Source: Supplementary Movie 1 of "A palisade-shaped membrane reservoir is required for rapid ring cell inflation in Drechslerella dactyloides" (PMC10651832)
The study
The fungus is grown on agar or in liquid and makes constricting rings, trapping devices for nematodes. Each ring has three ring cells and sits on two stalk cells that join it to a hypha. The authors examine how rings form, mature and respond to stimulation, and how the plasma membrane of the ring cells copes with changes in cell size.

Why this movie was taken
It is part of the basic description of ring behaviour, before any mutant is studied, and goes with a time-lapse figure panel on a mature ring; a companion movie uses an immature ring. The fungus is presumably the wild-type strain 29, and the nematode presumably Caenorhabditis elegans, used elsewhere in the study; neither is stated for this file. Single-panel transmitted-light view, with no fluorescent marker described. No clock or scale bar is visible in the two frames checked; frame interval and playback speed are not stated.

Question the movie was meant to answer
When a nematode meets a mature ring, what do the ring cells and the nematode do, and over what time course?

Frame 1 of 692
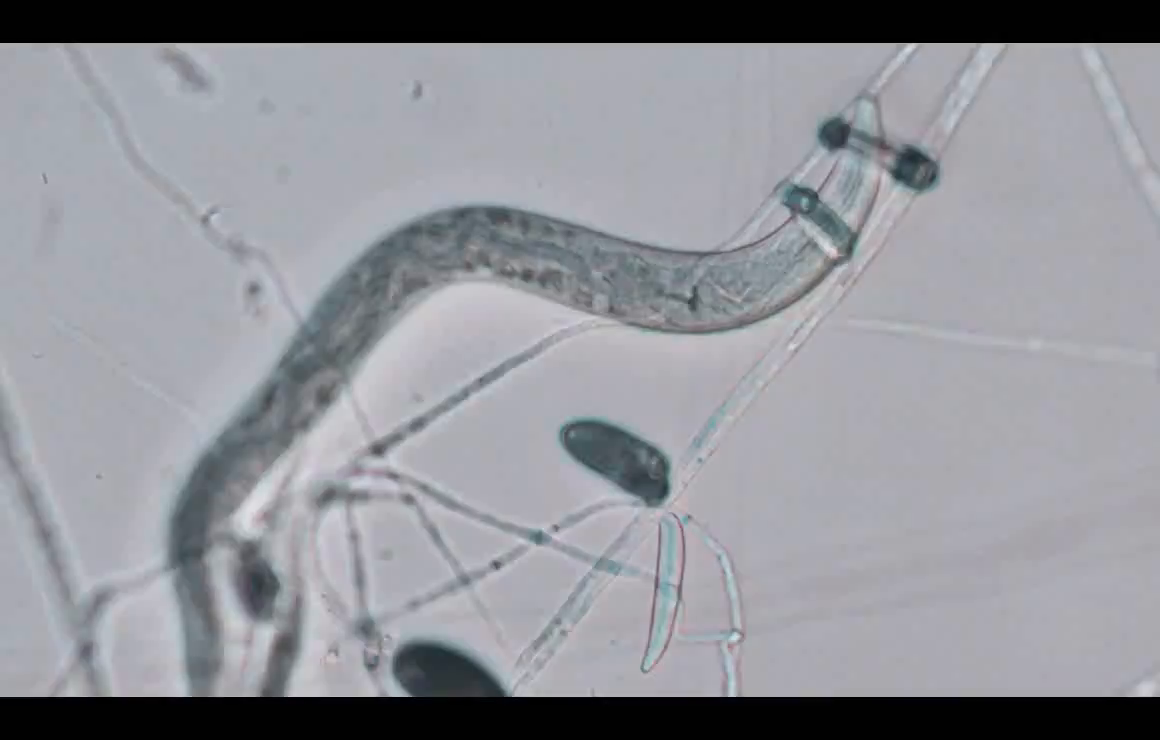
The predator here is a nematode-trapping fungus. Each constricting ring of *Drechslerella* consists of three curved cells, joined by a two-celled stalk to a hypha. From other work, contact with the inner face of a mature ring triggers signalling thought to involve G-protein-coupled receptors and calcium, and the cells then triple their volume, in about 0.1 s by one account (PMC3924618) and within seconds by another (PMC9769606). Water presumably rushes in and the lumen closes. The plasma membrane must gain area almost instantly, probably by drawing on stored membrane. The movie asks how contact with a nematode leads to this swelling, and how the prey responds.

The nematode has already pushed one end, probably its head, into what look like two successive rings beside a thick hypha. Both rings are seen nearly edge-on, as narrow bands crossing the body with dark ring cells in profile at their margins. The ring cells still appear slender and the cuticle is not visibly pinched, so the rings seem uninflated: the prey is inside, but the trap has not visibly fired. Dark ovals near other hyphae are probably further rings standing upright and seen obliquely; they are as dark as the uninflated rings, which suggests open traps, although closed rings, spores or eggs are possible. One frame cannot show whether the worm is advancing or struggling.

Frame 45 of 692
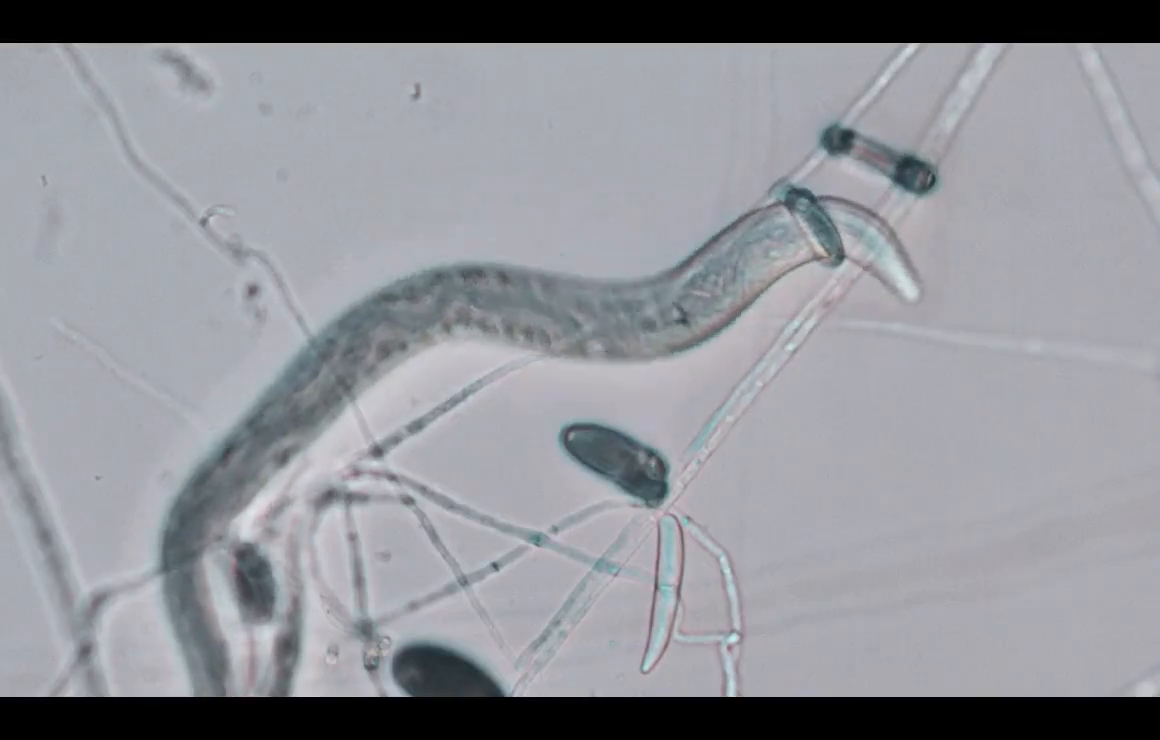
The nematode is still moving actively in an unfired trap. It draws its narrow end back from the farther ring, then swings the freed tip sideways while staying threaded through the nearer one. The farther ring is left open and slender, so contact with it did not trigger closure; the tip may have entered its lumen or only lain across it.

The body bends behind the nearer ring, which tilts with it and fits closely around the tapering front. The cuticle is not clearly indented and the ring cells have not obviously swollen, so the ring looks like a passive collar. Its changed outline is better explained by rotation than by inflation. Friction against its inner face is probably the relevant stimulus, though the pressure may still be below threshold or the response delayed.

The dark mark inside the worm, with granular tissue behind it, could be the pharyngeal grinder ahead of the intestine, which supports this being the head.

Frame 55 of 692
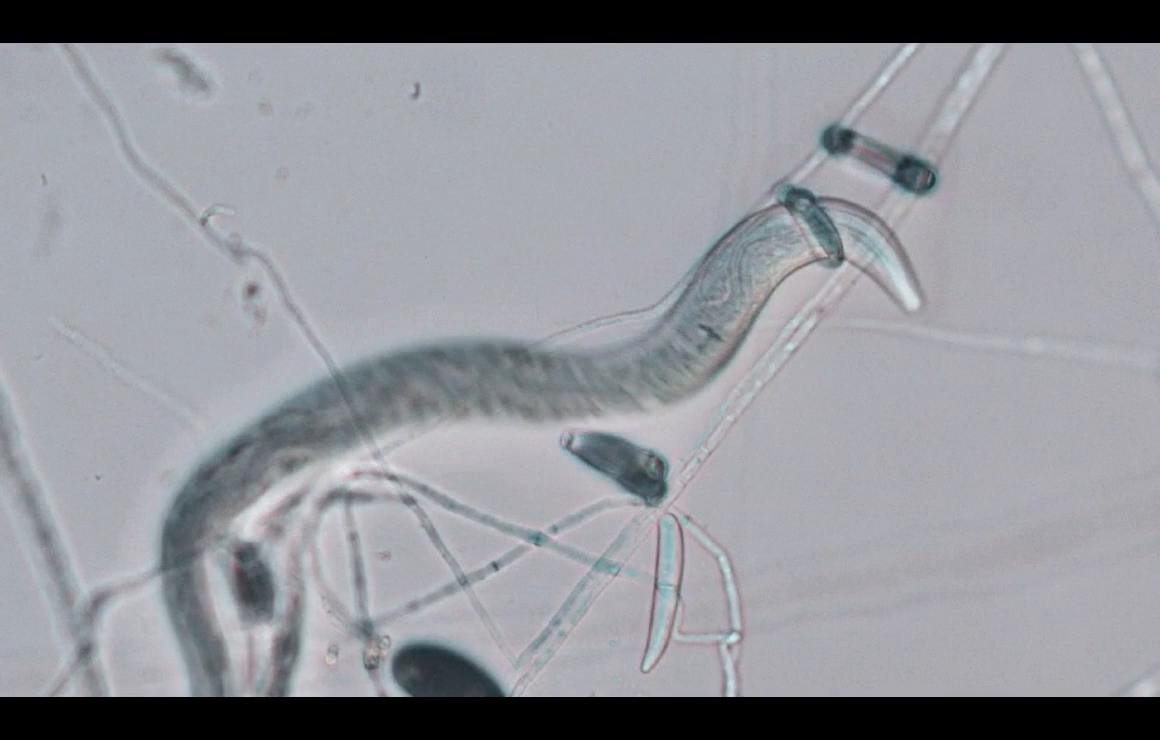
The nematode is levering its body against the ring rather than moving through it. Its midbody sweeps sideways, slowly at first and then faster, while the part inside the ring acts as a pivot and the head tip beyond barely shifts. The probable pharyngeal mark stays at nearly the same distance from the ring, so the worm makes little net progress either way. Alternating contraction of dorsal and ventral body-wall muscles would produce this bend and turn it into sideways load on the ring's inner face.

The ring cells show no clear swelling and the cuticle no new pinch, so the ring still looks unfired. Holding at this stage is probably friction and a snug fit.

The dark oval beside the thick hypha narrows, exposing a paler rounded end like the edge-on ring's, as the body swings toward it. That suggests a tilting ring and makes a spore or egg less likely, though whether it is open or already closed remains unclear.

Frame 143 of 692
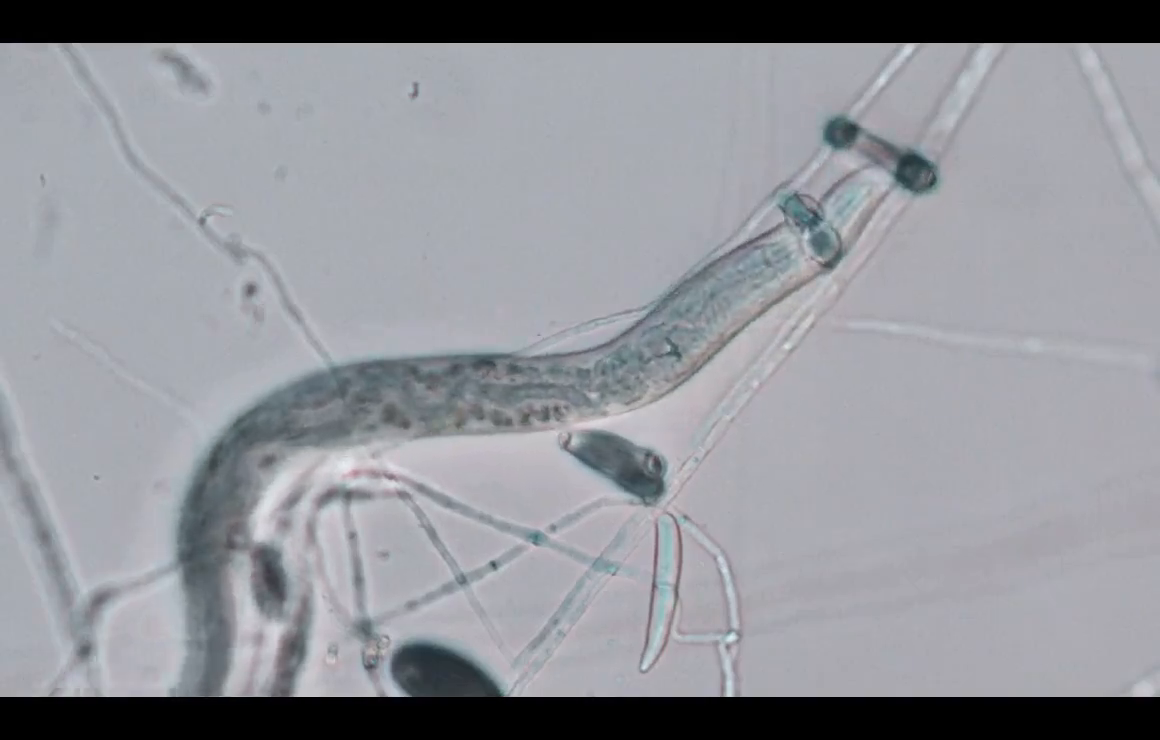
The ring around the worm now fires: its slender, dark cells become paler and rounder, and the band breaks into separate bulges. The cells stay slender while the head sweeps across to the opposite side. They pale at about frame 119, bulge clearly at one edge by 125, and have most of their swollen outline by 135. The change in thickness and contrast goes beyond tilt, so this fits inflation, probably by rapid water entry with stored membrane supplying new surface. A round core then stands out inside the lower cell, as expected of the large vacuole that forms just after inflation in this fungus (PMC9769606). The cells may not start in perfect unison, although the viewing angle could create that impression.

The worm's front straightens, and the probable pharyngeal mark shifts away from the ring, suggesting a backward pull. That pull is over by about frame 99 and the worm is almost still when the cells first pale, so the response is probably delayed or builds on sustained pressure; the effective stimulus is not visible. As the cells swell, the head beyond the ring swings back and straightens within a few frames, then hardly moves, as though the constriction straightens it or prompts a last flick. The farther ring remains dark without obvious swelling, so the response looks local to the ring holding the worm.

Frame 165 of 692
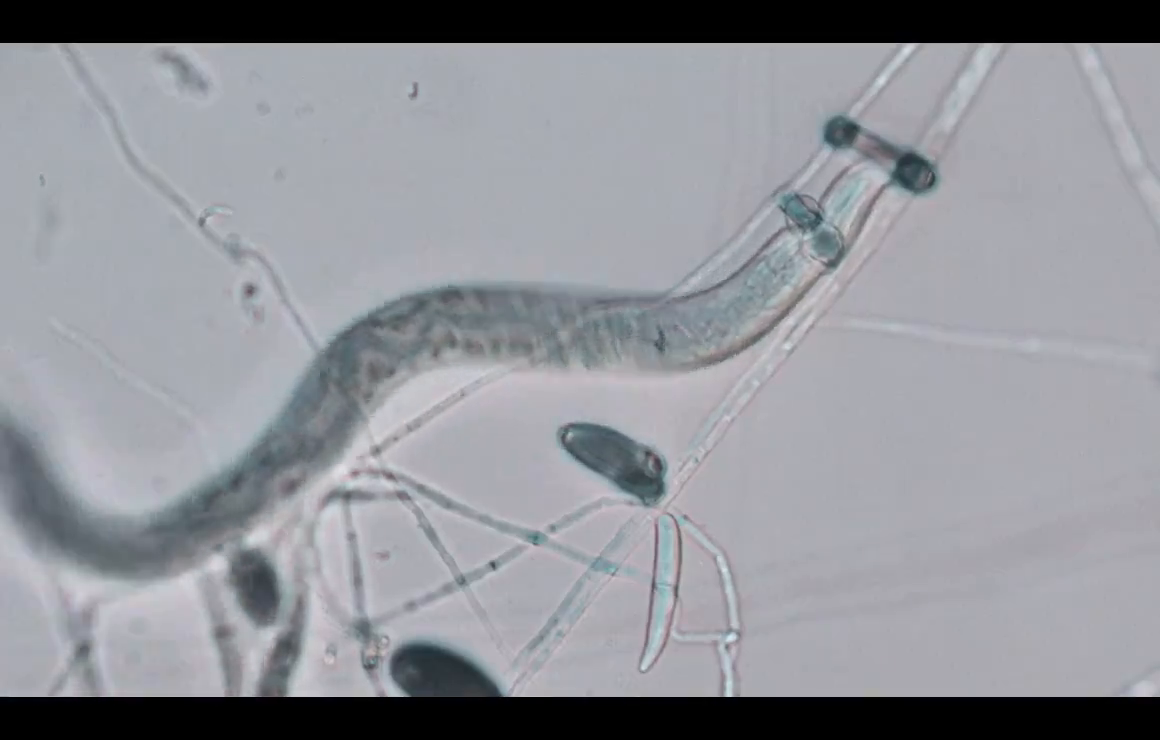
The fired ring now works as a clamp, holding the nematode while its body behind the ring thrashes. The swollen ring cells keep their size and pale, rounded form, so most of their visible inflation was probably complete by the previous note. Sustained turgor, with water retained behind an expanded membrane and wall, would explain why they do not yield. They overlap the worm in this view, so the remaining lumen cannot be measured.

The rear body first swings and unbends gradually, then sweeps quickly into a broad S-shaped wave at the end. Neuromuscular control behind the ring therefore still works. The probable pharyngeal mark stays at about the same distance from the ring, so this effort wins no escape. Transverse folds appear in the body wall just behind that mark, probably cuticle buckling as muscles shorten the body against a fixed front, although a focus change could also expose them.

The farther ring stays dark and slender, which supports a response confined to the stimulated ring.

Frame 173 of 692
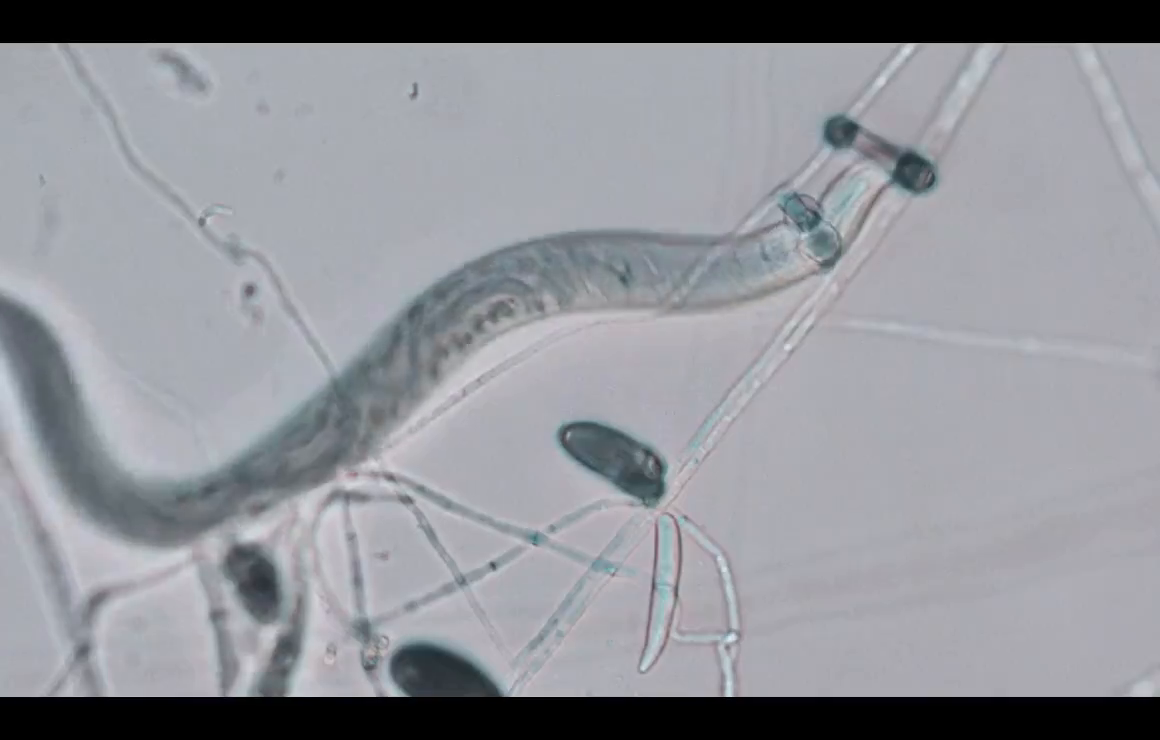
The captive nematode probably tries to back out, but the fired ring holds. Its body bends shift along the body toward the ring: the crest behind the probable pharyngeal mark moves forward, the rear trough follows, and the bend next to the ring flattens as the neck swings straighter. In *C. elegans*, bends running from tail to head accompany backward crawling (PMC5780044), so this pattern fits a reversal attempt, though the interval is too short to exclude a simple redistribution of bends. Most of the swing comes early, then slows.

The mark stays at nearly the same distance from the ring and the head beyond barely moves, so muscle work becomes bending rather than escape. The folds behind the mark become less regular, consistent with reversible buckling. The ring cells remain swollen and pale, with no visible loss of turgor.

Because firing paled these cells, the still-dark ovals, if they are rings, are more likely to be unfired.

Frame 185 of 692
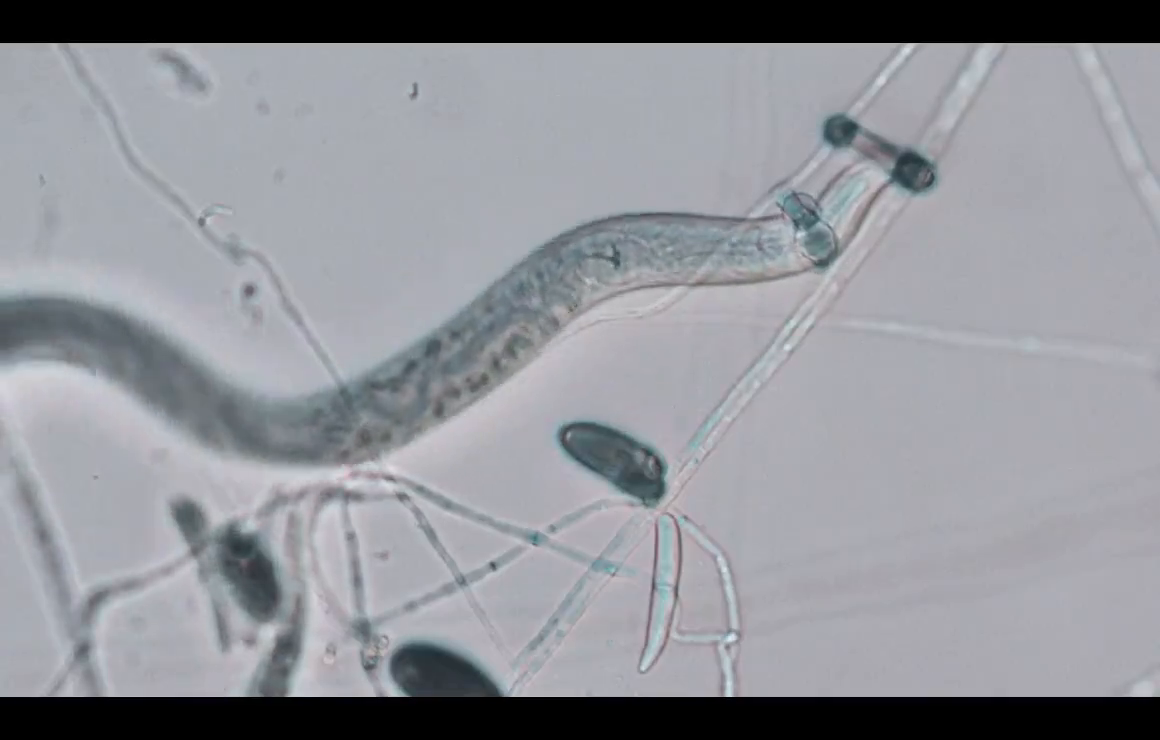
The earlier reading of a reversal attempt gains support: the bending wave keeps travelling toward the trapped head. The rear trough moves a long way along the body toward the ring, the crest near the probable pharyngeal mark shifts the same way more modestly, and a new crest enters from the tail side. Continued propagation is harder to explain as passive redistribution of bends. It implies that motor neurons and muscle behind the clamp remain coordinated, although the movie cannot separate a neural escape response from mechanical feedback.

The mark stays about equally far from the ring, so the wave yields no visible backward escape. The ring cells remain round and pale, tilting only slightly with the neck, which suggests that turgor is held under a changing load. The folds behind the mark fade as that region unbends, consistent with reversible cuticle buckling.

The lifting body uncovers a dark, blunt-ended fungal process beside a septate-looking oval; it leans over as the body leaves, probably released from pressure. Its identity is unclear.

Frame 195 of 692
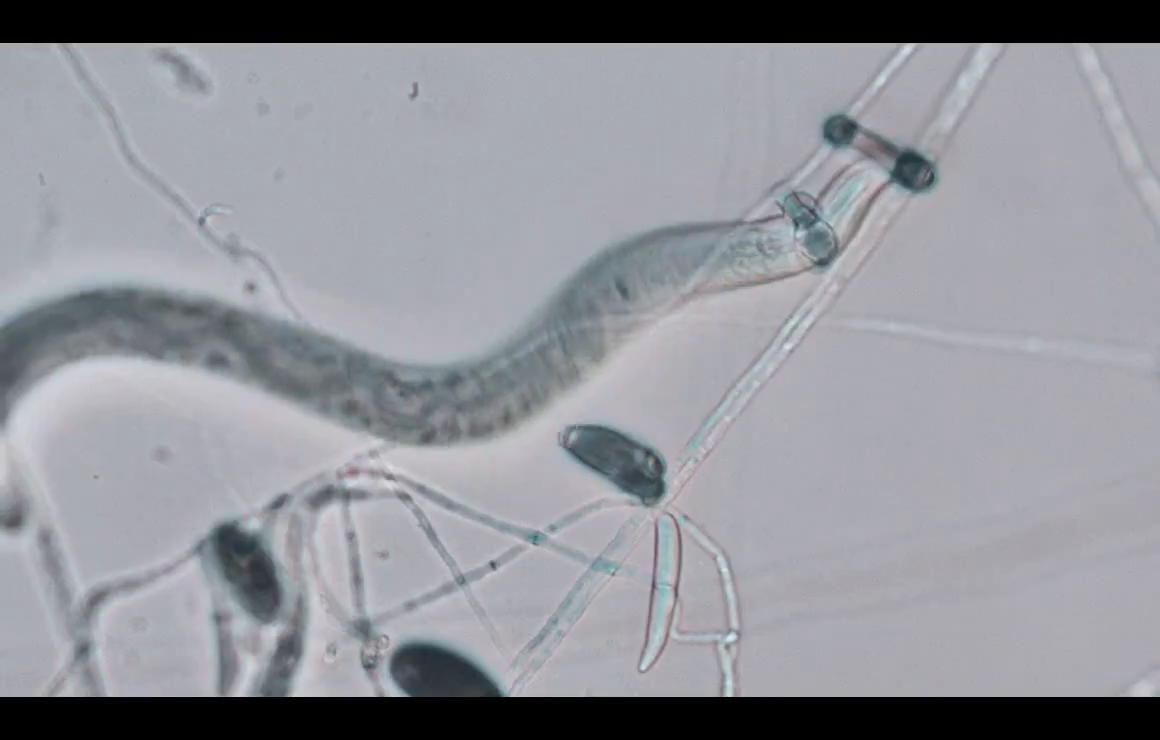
The trapped nematode keeps driving the wave toward its clamped head, now along most of the visible body. The rear trough advances well toward the ring, and the crest entering from the tail side follows. Movement is slow at first, then quickens. This again fits attempted backward crawling, with neurons and muscles still coordinated behind the clamp.

The probable pharyngeal mark stays at the same distance from the ring, so the worm gains no visible backward escape. Its neck bends more sharply, with creases running into the ring, as expected where flexible tissue works against a firm anchor. The ring cells stay round and pale, with no visible turgor loss, while the farther ring remains dark.

Transverse folds return behind the mark, but the mark blurs as they appear. Focus on the body surface may therefore expose them, which weakens the earlier inference that their fading showed reversible buckling.

The blunt process beside the septate-looking oval swings out of view, so it is flexible or loosely attached.

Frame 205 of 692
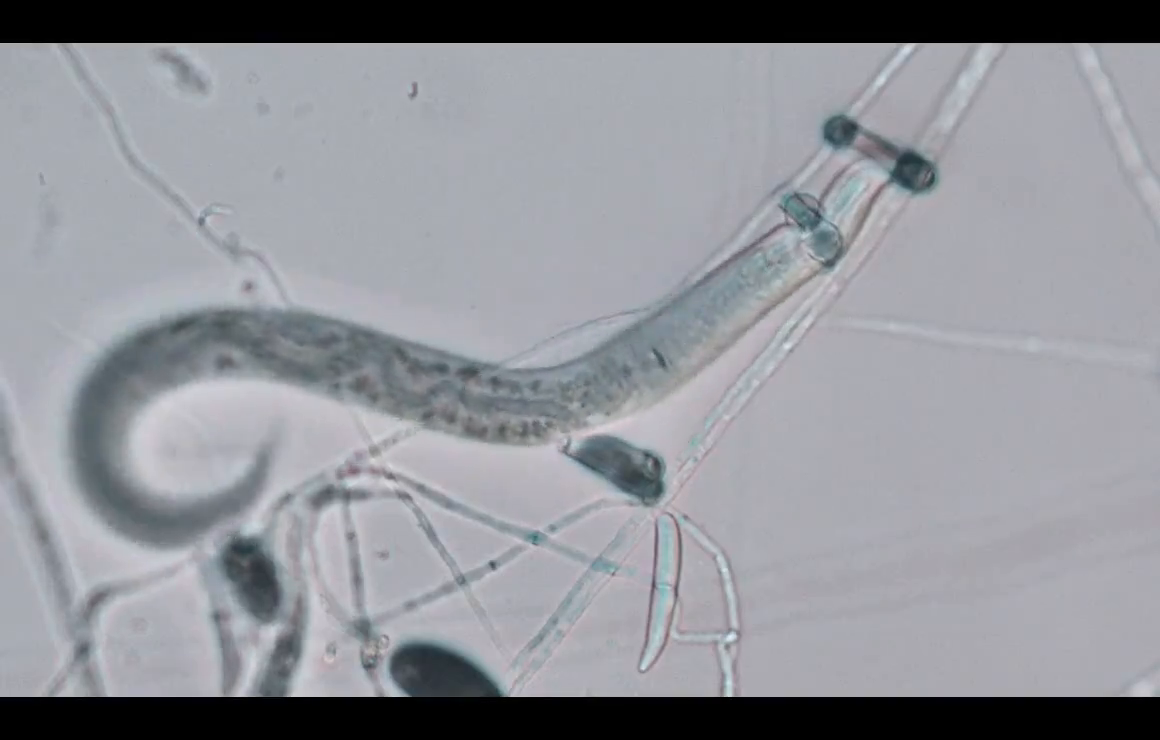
The trapped nematode carries its struggle all the way to the tail, which curls into a tight hook while the clamped front holds. The free end tapers to a fine tip, as nematode tails do, which strengthens the view that the head is in the ring. The tail hook fits a deep bend at the start of a tail-to-head wave: the trough and the crest behind it both advance toward the ring, slowly, then quickly, then slowly again. The neck straightens as its bend is pushed against the anchor. Tail muscles therefore still contract strongly on one side.

The probable pharyngeal mark stays about as far from the ring, so the tail's approach reflects bending rather than escape. The ring cells remain rounded and pale, still holding turgor. The folds vanish as the mark sharpens, again favouring focus over buckling.

The body settles against the dark oval beside the hypha. If that is a ring, contact with its outer side has caused no visible swelling.

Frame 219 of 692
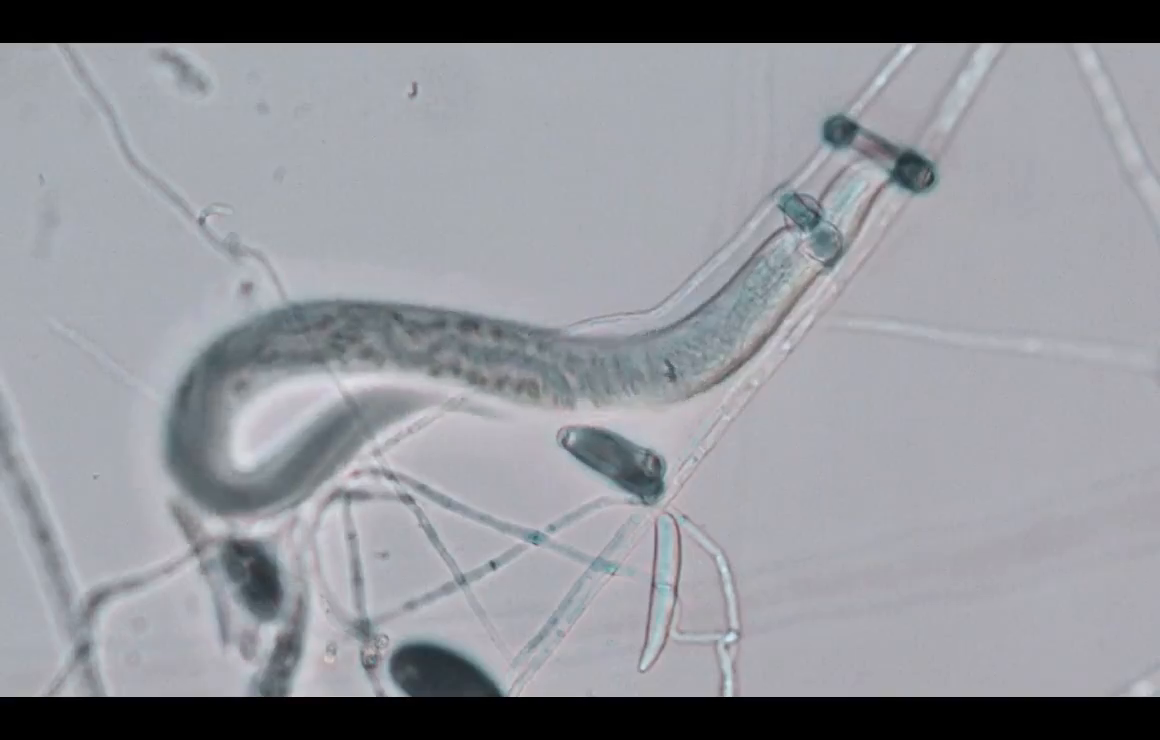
The trapped nematode passes its tail bend forward along the body: the hook opens into a hairpin, and more of the body now lies behind the bend. The tail straightens and its fine tip shoots toward the head, alongside the midbody. This happens slowly at first and then in a quick sweep, presumably as the muscles holding the hook relax and the opposing ones contract. It again matches a tail-to-head backing wave, now restarting at the tail.

At the held end, the trough moves nearer the ring and the neck curves more sharply, while the probable pharyngeal mark gains no distance. The ring cells stay swollen and pale, so the clamp resists another load. Transverse folds return behind the mark while it remains visible, so focus alone explains them less well and buckling becomes plausible again.

The body lifts off the dark oval, freeing its rounded end. The oval stays dark without visible swelling, so if it is a ring, that outside contact did not fire it.

